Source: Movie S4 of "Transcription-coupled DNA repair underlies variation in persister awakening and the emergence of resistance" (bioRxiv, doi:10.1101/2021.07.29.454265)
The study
The authors treat stationary-phase E. coli BW25113 and DNA-repair deletion mutants with the fluoroquinolone ofloxacin (5 µg/mL, 5 h), wash the drug away, and study how persisters, the few cells that tolerate the drug and can found a new population, recover in fresh medium.

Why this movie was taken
The text cites Movies S3-S4 together for single-cell recovery of mutants affecting transcription-coupled repair: ΔmfdΔuvrD, Δmfd and ΔgreA. The caption is only "Movie S4", so which of these strains is shown is unsure. Cells were spotted on an LB agar pad after washing. Single panel, apparently phase contrast only (cells dark on grey), with no fluorescent marker visible in the frames supplied; 100x objective. Images about every 15 min; the printed acquisition clock runs from 6.255 to 1089.906 min (about 18 h). No scale bar is visible.

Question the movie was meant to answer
What do individual cells do on fresh medium after ofloxacin is removed, when, and do cells differ from one another?

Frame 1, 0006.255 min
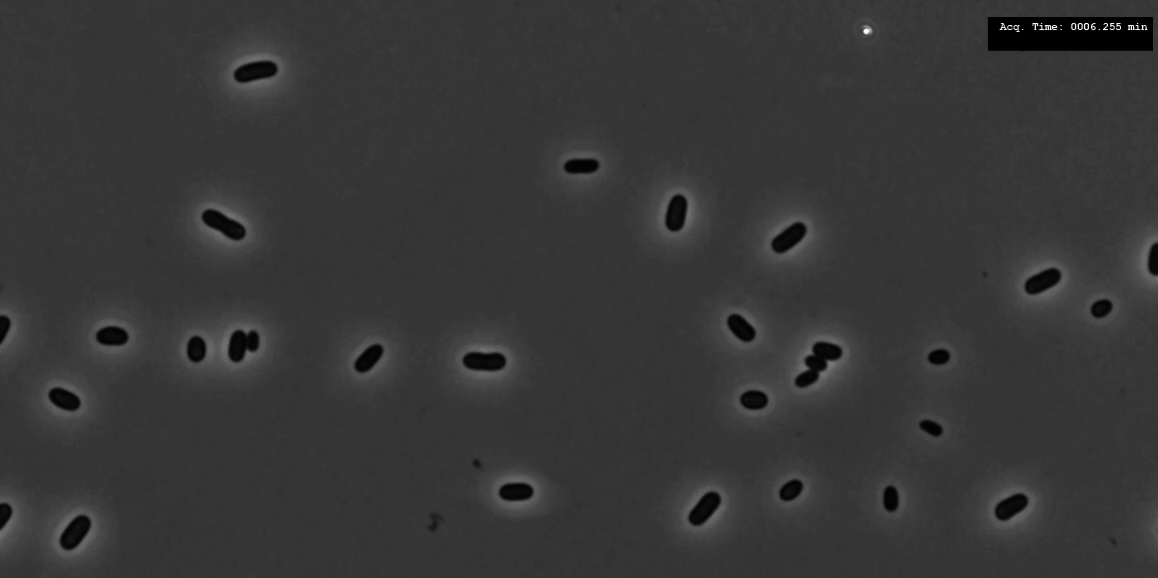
These *Escherichia coli* cells have just been moved from starvation plus ofloxacin to rich, drug-free medium, and they are still in their stationary-phase form: short, stubby rods, some nearly oval, mostly lying alone. A few have a waist at mid-cell, probably divisions left unfinished when nutrients ran out. All are uniformly phase-dark, so their envelopes still hold dense cytoplasm and none has visibly lysed. That says nothing about their DNA, and persisters cannot be told from doomed cells.

Ofloxacin traps gyrase and topoisomerase IV on cut DNA. From other work, starved cells suffer limited harm while replication and transcription are low; the danger comes when nutrients restart both, and trapped complexes or their remnants become double-strand breaks. RecBCD and RecA then repair breaks and trigger the SOS response, whose SulA blocks FtsZ, so cells elongate without dividing.

The deleted genes act where RNA polymerase stalls: Mfd pushes it off and recruits Uvr repair proteins, UvrD can pull it backward, and GreA helps backtracked polymerase resume. Which mutant this is remains unsure. The movie tests which cells restart growth, whether they filament, and whether any filament divides into viable progeny, against cells that stay inert or lyse.

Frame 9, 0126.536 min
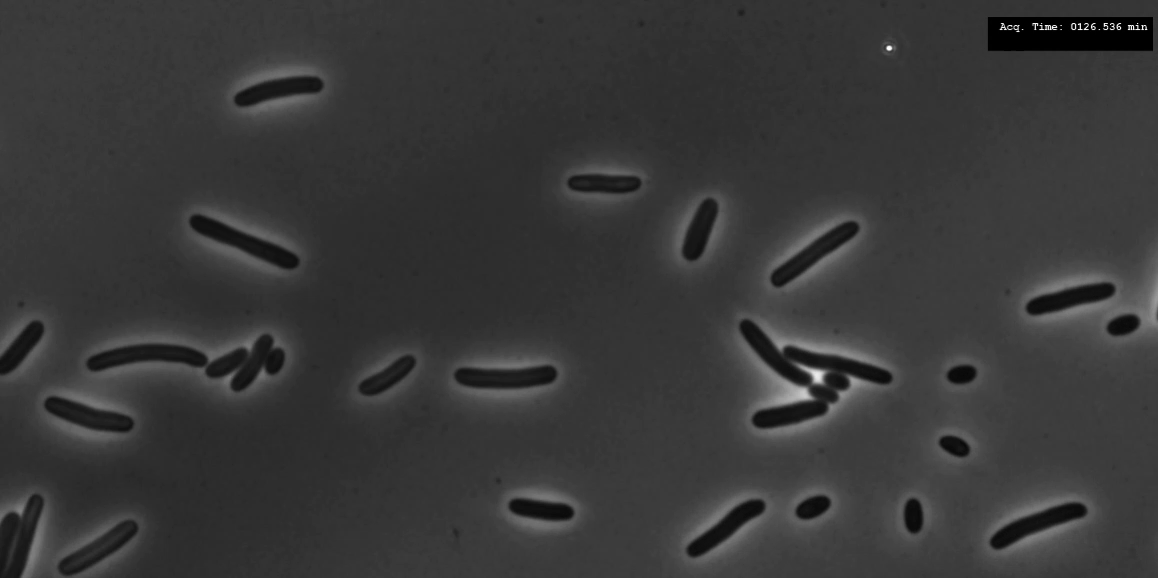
Most of these cells have left stationary phase and are growing, but none I can follow has divided. They barely change in the first 15 minutes, as starved cells rebuild ribosomes and metabolism. By about 50 minutes many are clearly longer, and the lengthening then gathers pace. Most rods have now roughly doubled or more in length, and the fastest has about quadrupled.

Wall synthesis is clearly running, while septation lags or is blocked. The waisted cells lengthen into continuous rods instead of splitting, so those waists were not divisions ready to finish. SOS-induced SulA is a likely cause as restarted replication meets damaged DNA, though a slow exit from starvation could also delay the shorter cells.

Cells already differ: the smallest isolated ovals are only about a third longer, and two ovals in the clump lag beside a fast-elongating neighbour, so shared medium cannot explain it. The isolated ovals have swollen and lengthened a little, so they are slow rather than fully dormant; damage or poor reserves may limit them. None has visibly lysed, and elongation does not yet mark a persister.

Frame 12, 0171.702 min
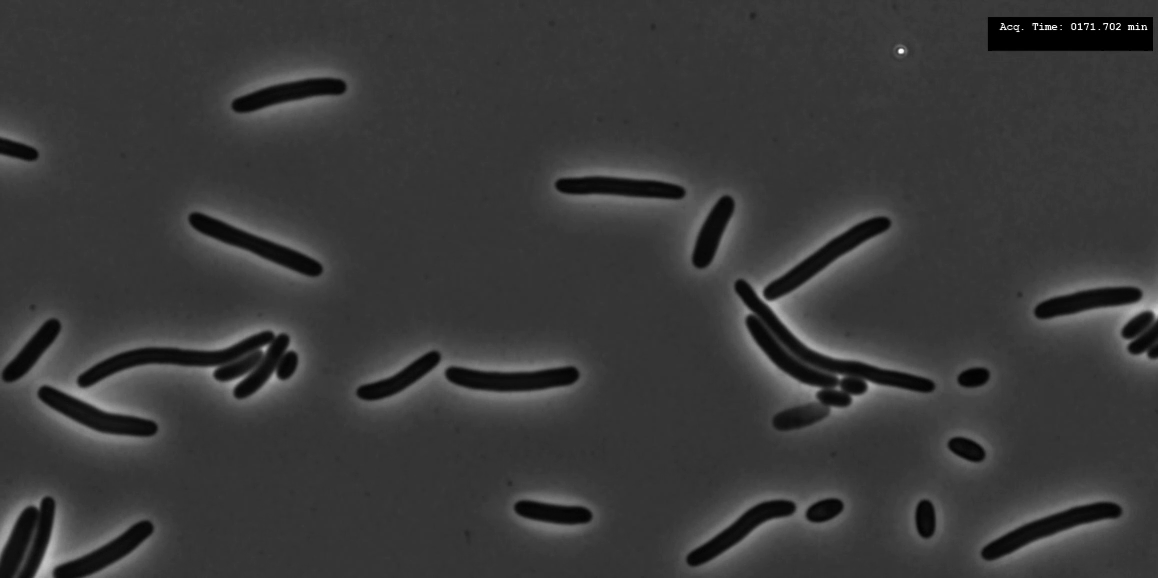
Resuming growth has not saved every cell: one rod in the clump, dense and already elongated, starts losing phase density by about 142 minutes. It pales first at the end touching the small ovals, then along its length, and shortens into a grey ghost. Cytoplasm is evidently leaking through a failed envelope and turgor is falling. The loss takes 30 minutes or more, so this is slow leakage rather than an abrupt burst. Unrepaired DNA breaks after growth restarted could lie behind it, but phase contrast cannot show that.

Its neighbours keep filamenting. The fastest clump cell roughly doubles in 45 minutes and slides along its partner; other rods gain only 15–75%, so growth rates are diverging. I see no clear division among them, making a sustained block, probably SOS-driven, more convincing than a simple lag for the longest cells. The isolated ovals remain dense and barely grow. Extra short cells at the right margin may have moved into view, so I do not count them as daughters.

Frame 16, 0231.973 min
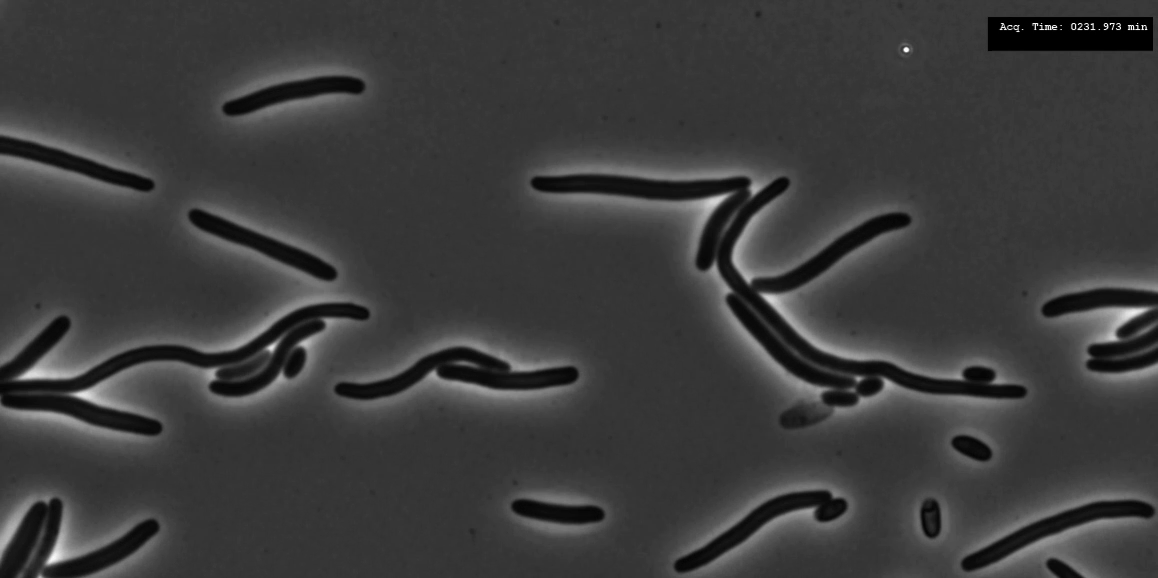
Filamentation deepens: the two longest cells roughly double again in an hour, while several rods gain only 10–30%, and none I can follow divides. Envelope synthesis and cytoplasmic growth therefore continue without productive septation, consistent with SulA still holding FtsZ back, though DNA lying unsegregated across division sites could also block it through nucleoid occlusion. The filaments bend along neighbours and push an oval aside, so their bodies keep extending under turgor.

The first ghost thins to granular residue. A second short cell, wedged beside the left-hand filament, also looks paler, but it keeps a smooth outline and still lengthens slightly. A leaking cell should shrink, so phase shading between its thick neighbours is the likelier reason.

Most ovals remain small and dense, but one isolated oval changes within a single interval: between 217 and 232 minutes a clear cap appears at one pole and its interior turns uneven, while its outline holds. Its cytoplasm has probably pulled away from the envelope, as in plasmolysis, so water or solutes were lost without the envelope collapsing. Not growing is no guarantee of stability, and no filament has yet produced progeny.

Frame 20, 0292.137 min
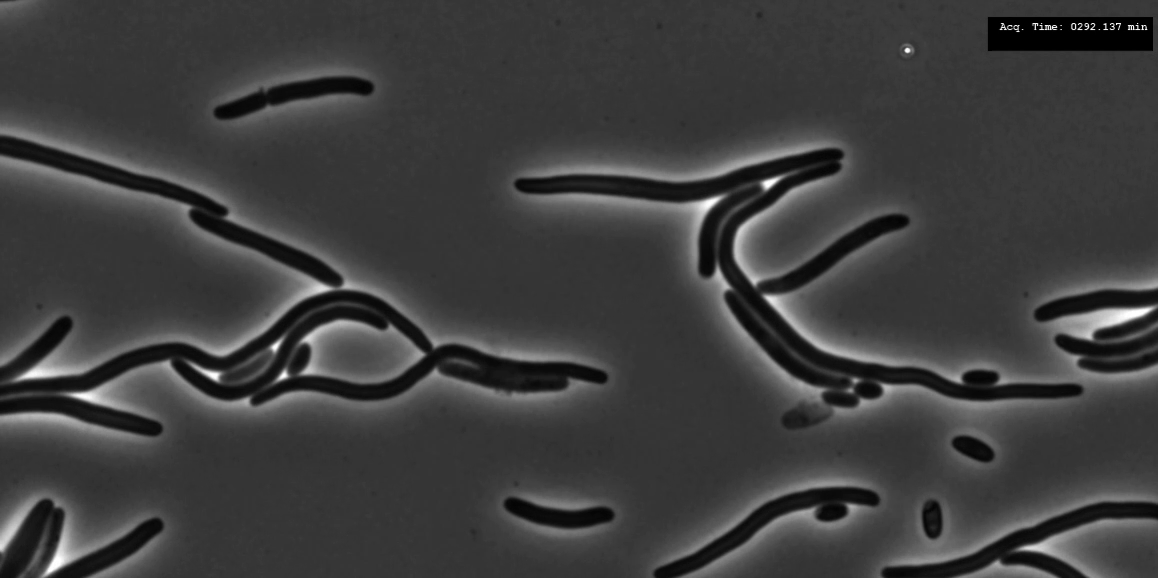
The first division has now come, and it is off-centre. One isolated rod, only about 15% longer over the hour, pinches at roughly a third of its length by about 277 minutes and is nearly or fully parted by 292. Both halves stay dense, so a septum probably sealed them rather than the rod snapping. FtsZ evidently works again here, perhaps because repair let LexA re-form and SulA be degraded. In other filamenting *E. coli*, Min oscillations and nucleoid position favour such off-centre sites. Whether both daughters inherited usable chromosomes is unknown.

Other filaments stay undivided; one of the central pair about doubles in length. Its partner, dense at 277 minutes, is pale and granular at 292. That envelope failed within one imaging interval, much faster than the earlier leaks, so vigorous elongation does not ensure survival.

The ovals barely grow. The uneven isolated one keeps its clear polar cap and its outline without fading further, which fits cytoplasm retracted inside an unbroken envelope better than leakage.

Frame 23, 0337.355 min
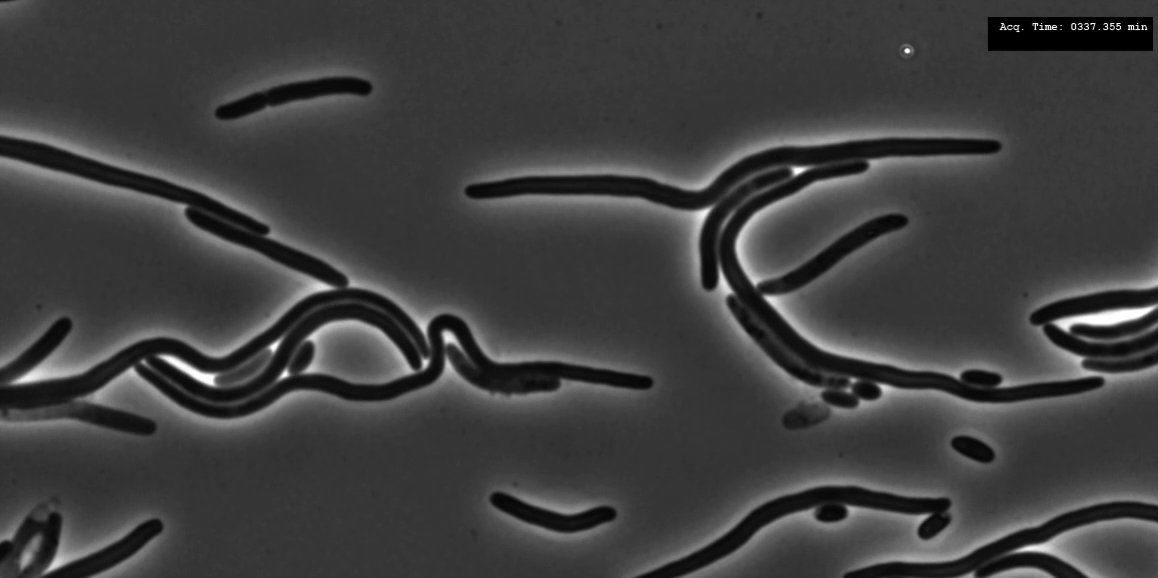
Recovery is splitting further: the strongest filaments keep growing at about 60% in 45 minutes, while envelope failure spreads and no new division appears. The central survivor elongates so fast against its neighbours that its body buckles into a tight loop, showing that wall insertion along its length outpaces sliding.

Death now takes several forms. One left-hand filament, dense at 307 minutes, pales along one stretch by 322 while its tip stays darker. A hidden septum or condensed cytoplasm may be slowing leakage from that end. In the lower-left cluster, a rod fails by 307 minutes and leaves bubble-like blebs at its pole, suggesting membrane escaping through a weakened wall. A clump rod turns mottled without lengthening, perhaps as cytoplasm contracts or begins leaking.

The two products of the off-centre division stay dense but have not grown, so the septation alone no longer suggests successful repair. The retracted oval, swung round by a growing filament, carries its clear cap with it, so the gap belongs to that pole of the cell and is not a product of tilt.

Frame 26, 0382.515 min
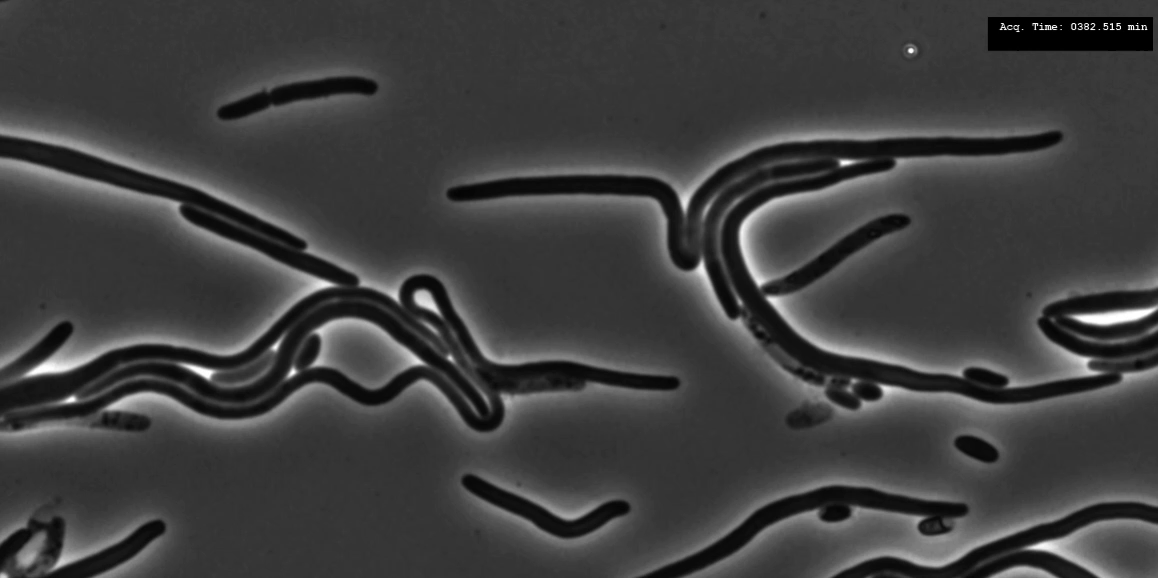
Growth and death continue side by side, with no new division I can identify. The long right-hand filament gains roughly a third in length and folds into a hairpin against its neighbours. The central survivor's loops also tighten, so its wall is still being inserted along a body that cannot slide freely. The isolated bent rod, previously modest, lengthens by about 40%, so vigorous growth is not confined to the longest filaments.

The left-hand filament's darker tip, still fairly dense at 352 minutes, is pale and granular by 367. Whatever slowed leakage there only delayed failure. The mottled clump rod fades to dark remnants in an emptying envelope, making its mottling an early sign of death. A nearly non-growing rod now shows pale spots near its end, perhaps cytoplasm pulling back.

The oval beside the lower filament's tip keeps its clear cap, and its interior looks more gapped, yet its outline has not collapsed. Its cytoplasm is still retracted after about 150 minutes, without clear signs of a leak. The divided pair separate more cleanly but barely grow.

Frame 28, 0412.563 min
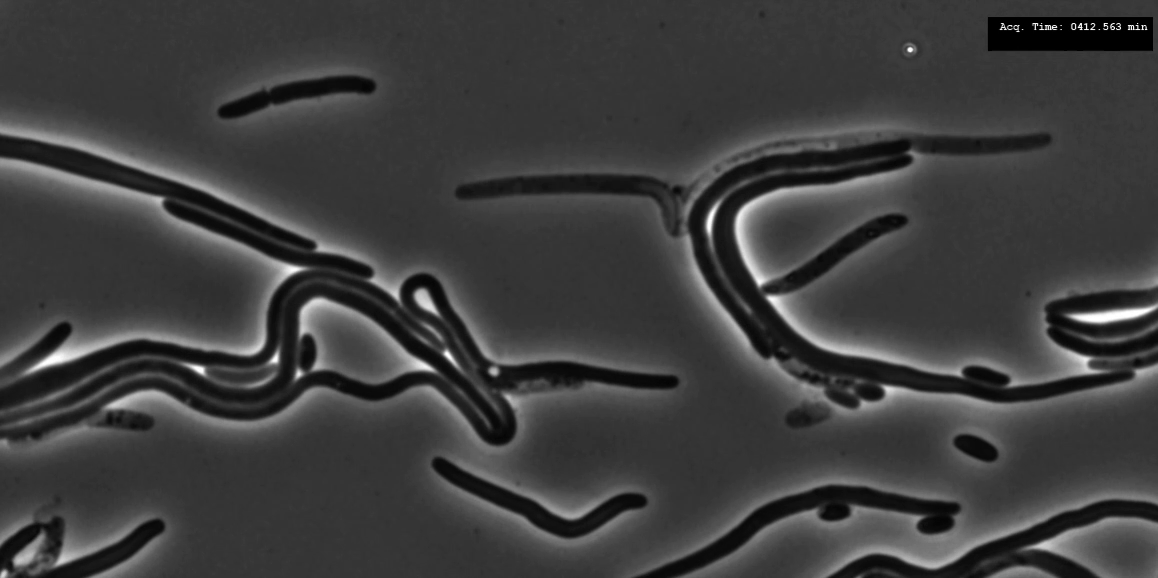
The long right-hand filament, which had been lengthening vigorously until now, dies. Its curved middle is already slightly paler at 397 minutes. By 412 that stretch is a thin, granular ghost, while both arms are evenly grey but still rod-shaped. The envelope probably failed near the bend and cytoplasm leaked along a continuous compartment. The lost turgor also let the growing neighbours press into the space the middle had occupied. Damage from failed DNA repair may lie behind this, but wall failure at the strained bend is another possibility.

Other filaments still grow: the isolated bent rod gains about a quarter, and the central pair steepen their shared bend as lengthening pushes them sideways. Shallow notches on them might be early septa, but no cell separates. The divided pair remain dense and static.

The oval at the lower filament's tip refills: its clear cap vanishes between 382 and 397 minutes, and it is now uniformly dense and fuller. Its cytoplasm must have re-expanded within an intact envelope, so this cell probably regained water and solute balance. Pale gaps in a cell are therefore not always a sign of death.

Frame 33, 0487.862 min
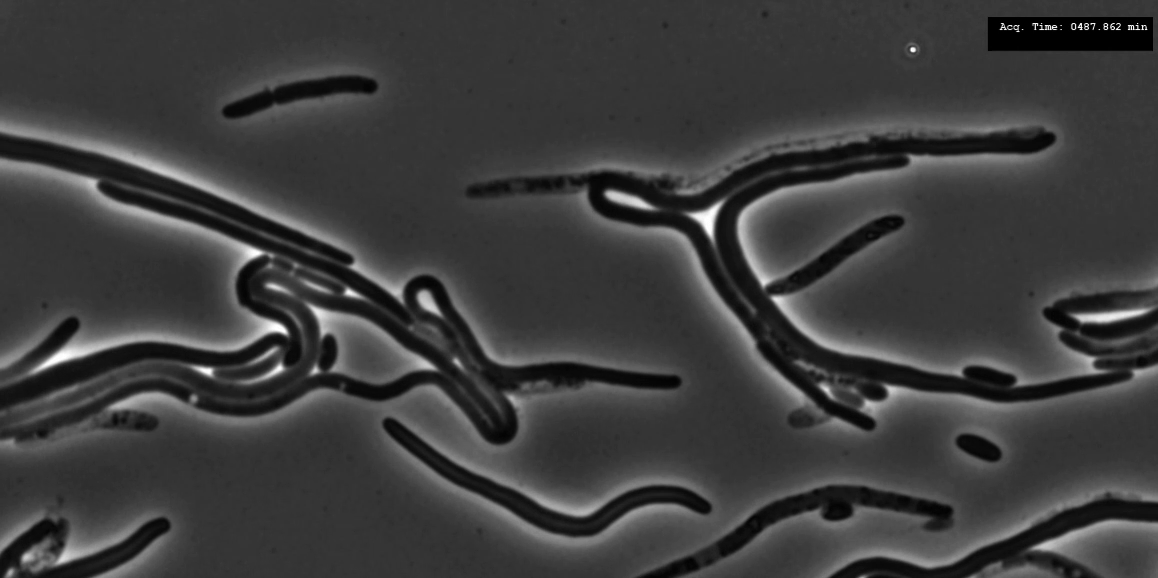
Septation has returned in the central filaments while they are still elongating. The shallow notches there deepen into clear gaps at 427–442 minutes, confirming them as early septa. One long body has been cut into several dense pieces, including a very short one, and a new free end curls over its neighbour near the S-bend. FtsZ must again be assembling rings, probably as SOS falls and SulA is degraded, but the pieces are uneven and may not all hold complete chromosomes. One short piece, cut off beside the central loop by 427, already pales between 457 and 472.

Undivided cells also keep growing: the isolated bent rod gains about half its length, and the right-hand filament that lay inside the dead one advances along it, buckling into space it vacated.

Death continues. The left arm of that dead filament turns granular, so its even grey was a stage of slow leakage. The lower filament, dense at 412, shows a pale gap at 427 and breaks into dark patches from 442. The oval at its tip, refilled and slightly larger, is still dense at 472 but a faint remnant at 487, so restoring its density did not save it. The earlier divided pair remain dense and static.

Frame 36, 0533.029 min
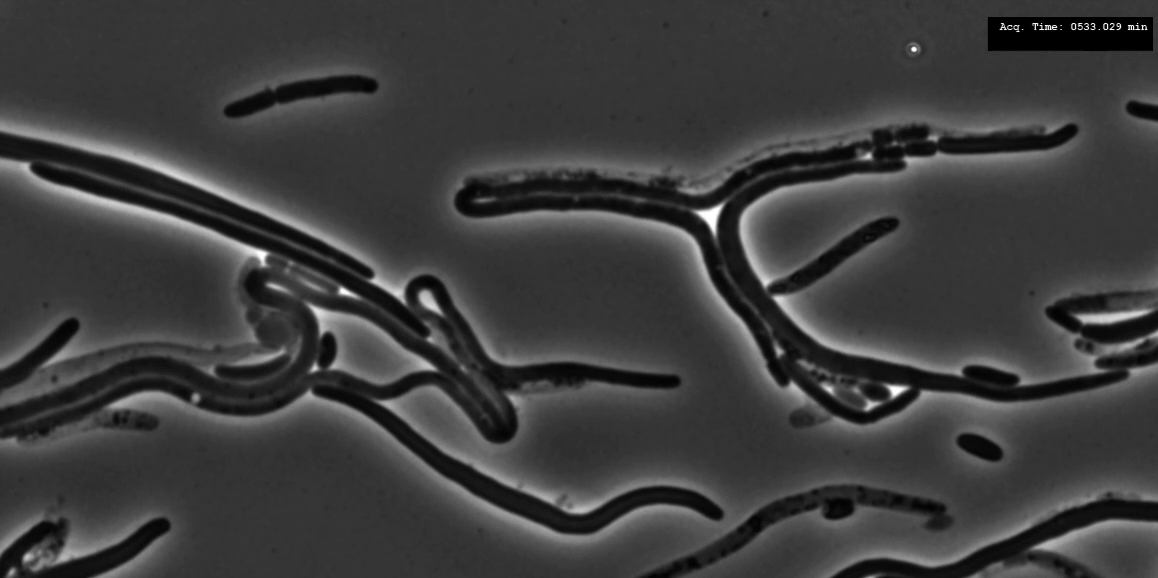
The system now shows division and lysis running in parallel, sometimes within one lineage. Along the dead right-hand filament, its growing neighbour cuts its outer stretch into several short, dense cells by about 518 minutes. They lie stacked as some slide past others, beside a longer end piece. This neighbour's opposite end has also separated a bending piece by 533, while its hairpin loop advances along the ghost. FtsZ is therefore working at several sites before elongation stops, but whether these short cells can grow is not yet known.

In the S-bend, one dense piece fails between 503 and 518 minutes, leaving a round, pale bulge, probably membrane and cytoplasm pushed through a wall breach by turgor. The adjoining long body, still fairly dense at 518, is a ghost by 533. The short curved cell long wedged between this body and its neighbour, pale through much of the movie, looks dense again as the body beside it empties. It has also lengthened over that time, so shading from thick neighbours, not leakage, had paled it.

The isolated bent rod still lengthens by about a quarter; the early divided pair does not.

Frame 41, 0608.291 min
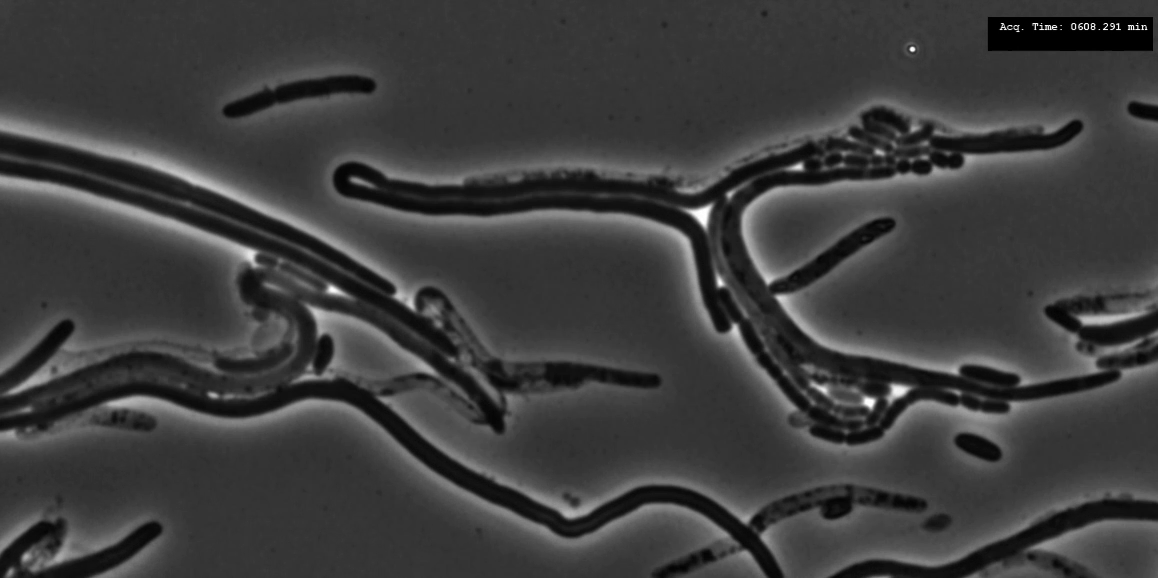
Division has now become productive: on the right, the filament flanks fragment into crowds of short, dense rods. The upper stack roughly doubles or more in number and buckles outward. The piece freed from the hairpin filament is cut into a chain by 563–578 minutes, and its bent neighbour follows. Both groups come mainly from opposite ends of this one filament, whose hairpin middle still advances undivided, so rings form near its ends but not along its middle. The spreading stack suggests the short rods also grow, a first sign of a reviving lineage. Probably SOS has fallen and chromosomes segregate well enough there to admit rings at regular spacing, though phase contrast shows no DNA.

Recovery is not shared. The central loop and its thin neighbour, dense at 563 minutes, are pale by 578, and the broad left-hand filament greys in the same interval, its leaking slower. The long filament on the bundle's inner curve turns mottled from about 593. The isolated bent rod nearly doubles, extending at both ends with no clear septum, so growth and division are still uncoupled in this cell. The early divided pair stays static.

